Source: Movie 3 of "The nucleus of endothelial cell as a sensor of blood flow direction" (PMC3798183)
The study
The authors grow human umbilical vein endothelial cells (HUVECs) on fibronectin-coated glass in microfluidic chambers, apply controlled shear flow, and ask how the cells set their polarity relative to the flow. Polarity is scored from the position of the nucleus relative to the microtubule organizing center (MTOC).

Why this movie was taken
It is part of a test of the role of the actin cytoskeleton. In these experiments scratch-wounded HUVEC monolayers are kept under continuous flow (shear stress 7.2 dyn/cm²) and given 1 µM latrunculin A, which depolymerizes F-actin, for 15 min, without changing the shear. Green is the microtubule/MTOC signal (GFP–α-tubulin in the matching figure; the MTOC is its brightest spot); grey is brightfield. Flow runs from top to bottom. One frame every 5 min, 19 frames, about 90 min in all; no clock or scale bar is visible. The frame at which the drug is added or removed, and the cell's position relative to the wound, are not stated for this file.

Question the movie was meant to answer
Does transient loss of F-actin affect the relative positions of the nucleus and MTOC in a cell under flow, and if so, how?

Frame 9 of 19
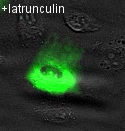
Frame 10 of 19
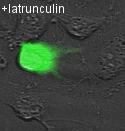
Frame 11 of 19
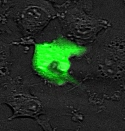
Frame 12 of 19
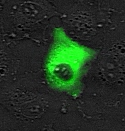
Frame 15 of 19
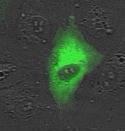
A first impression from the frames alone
A brief drug pulse switches nucleus–MTOC order, and the new order persists after the cell has re-spread. Seen: the densest tubulin is downstream of the nucleus through frame 9, upstream of it from frame 12, and stays there to frame 19. The nucleus reappears at nearly its old level along the flow, so the net change is mostly the tubulin mass passing it. Inference: two arrangements may each be stable under the same shear, with F-actin as the barrier between them, so that brief actin loss lets the cell fall into the flow-favoured one. This differs from shear simply pushing the nucleus while the MTOC stays still. The MTOC is inferred from saturated signal and this is one cell.

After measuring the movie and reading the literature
Brief actin loss flips endothelial cell polarity
In one flow-exposed endothelial cell, a brief drug pulse that dissolves actin is followed by the nucleus and the densest microtubule region swapping sides and staying swapped for about 40 minutes, which the source paper already reports and plots for 14 cells.

Untested: the movies have no drug-without-flow, vehicle or flow-reversal control, no centrosome marker, and only about 40 minutes after washout. Cause and bistability therefore cannot be decided here.

Endothelial cells at the upstream edge of a wound keep their microtubule organizing center downstream of the nucleus. Does a short loss of actin reverse this, and for how long?

In this cell it does. The densest tubulin lies downstream of the nucleus in 9 of 9 frames before the rounding and upstream in 9 of 9 frames after it, whatever brightness cut-off is used, and also in frames 7 and 15, which are not saturated. Frame 10 shows a rounded cell with no visible nucleus, so the path is hidden. Neighbours keep their places, so the picture was not flipped.

The reader added that the tubulin passed the nucleus. In image coordinates the nucleus stays at y about 70 while the tubulin moves 27 pixels upstream. But the cell itself retracted and re-spread: relative to its outline, both changed sides. Background registration failed. The movie cannot say that shear did not push the nucleus.

The blebbistatin cell also reverses, from +12 to -10 pixels between frames 9 and 16, passing through a sideways stage. Within that cell nucleus and tubulin move by similar amounts, which speaks against a mainly tubulin-driven swap as a general rule. In the drug-free movie, at higher shear, downstream-to-upstream reversals within one 10-minute step were found in 2 of 47 steps, at least one of them a segmentation error. Slower crossings do occur without drug, so actin loss appears to speed a change that flow already favours. That comparison is rough, because shear and cell position differ.

The paper reports the finding. Its text states the reversal, Fig. 3b shows what looks like this cell, and Fig. 3d plots the mean of 14 upstream cells going from about -55 to +45 degrees and staying there, while 12 downstream cells barely change. Figs 2 and S2 show the actin lamellum and its loss. The authors argue that actomyosin resists the flow-favoured order.

What remains is 'bistable'. Continued shear is enough to keep a flow-favoured order, and the lamellum that held the first order may not return. In zebrafish, polarity is lost within minutes when flow stops, so persistence depends on setting. I judge the observation real and already published, the barrier idea largely the paper's own, and true bistability untested.

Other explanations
1) Literal bistability (two stable states under the same shear), about 20%; a narrower version of the best account. For: both orders held at unchanged shear in Fig. 3d. Against or untested: lamellum and neighbour contacts may not be restored after washout; only about 40 min followed; in drug-free s3 cells drift over to the upstream order with time, as does the Fig. 1 population, which suggests one favoured order rather than two.
2) Retraction and re-spreading reset the order geometrically, with drag on the nucleus unnecessary: about 35% as a major contributor in this cell (not exclusive of the best account). For: full rounding and a shift left and upstream (centroid y 72 to 57, x 54 to 38, frames 9-10). Against: consistent mean direction in upstream cells; the blebbistatin cell turns gradually, although it also rounds.
3) The bright mass is thick cytoplasm and the MTOC did not change sides: about 10-15%. For: saturation, no spot. Against: authors mark the MTOC on opposite sides in what looks like the same cell (Fig. 3b).
4) Frame flip, drift or splice: <3%.

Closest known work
PMC3798183 (opened, source): nearest; same experiment, switch, persistence and actin-as-restraint idea. Left over: only the question which body moved, and the word bistable.
PMC4895482 (opened in passages): zebrafish endothelial polarity by Golgi is lost within minutes of stopping flow and can re-form; no actin pulse, flow removed, so it differs in test and system.
PMC9247619 (opened in passages): review citing the source for nuclear displacement and Morgan 2011 for nesprin-3; no drug pulse.
PMC2947498, PMC4802043: search results only, not opened.

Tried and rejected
Substrate registration with neighbour patches: failed. Template flip test: no usable positive control, replaced by eye. Frame 10 order: nucleus not found. Drug-free rate from s3: usable only as a rough bound because segmentation errors occur. Literature searches gave no other direct match.

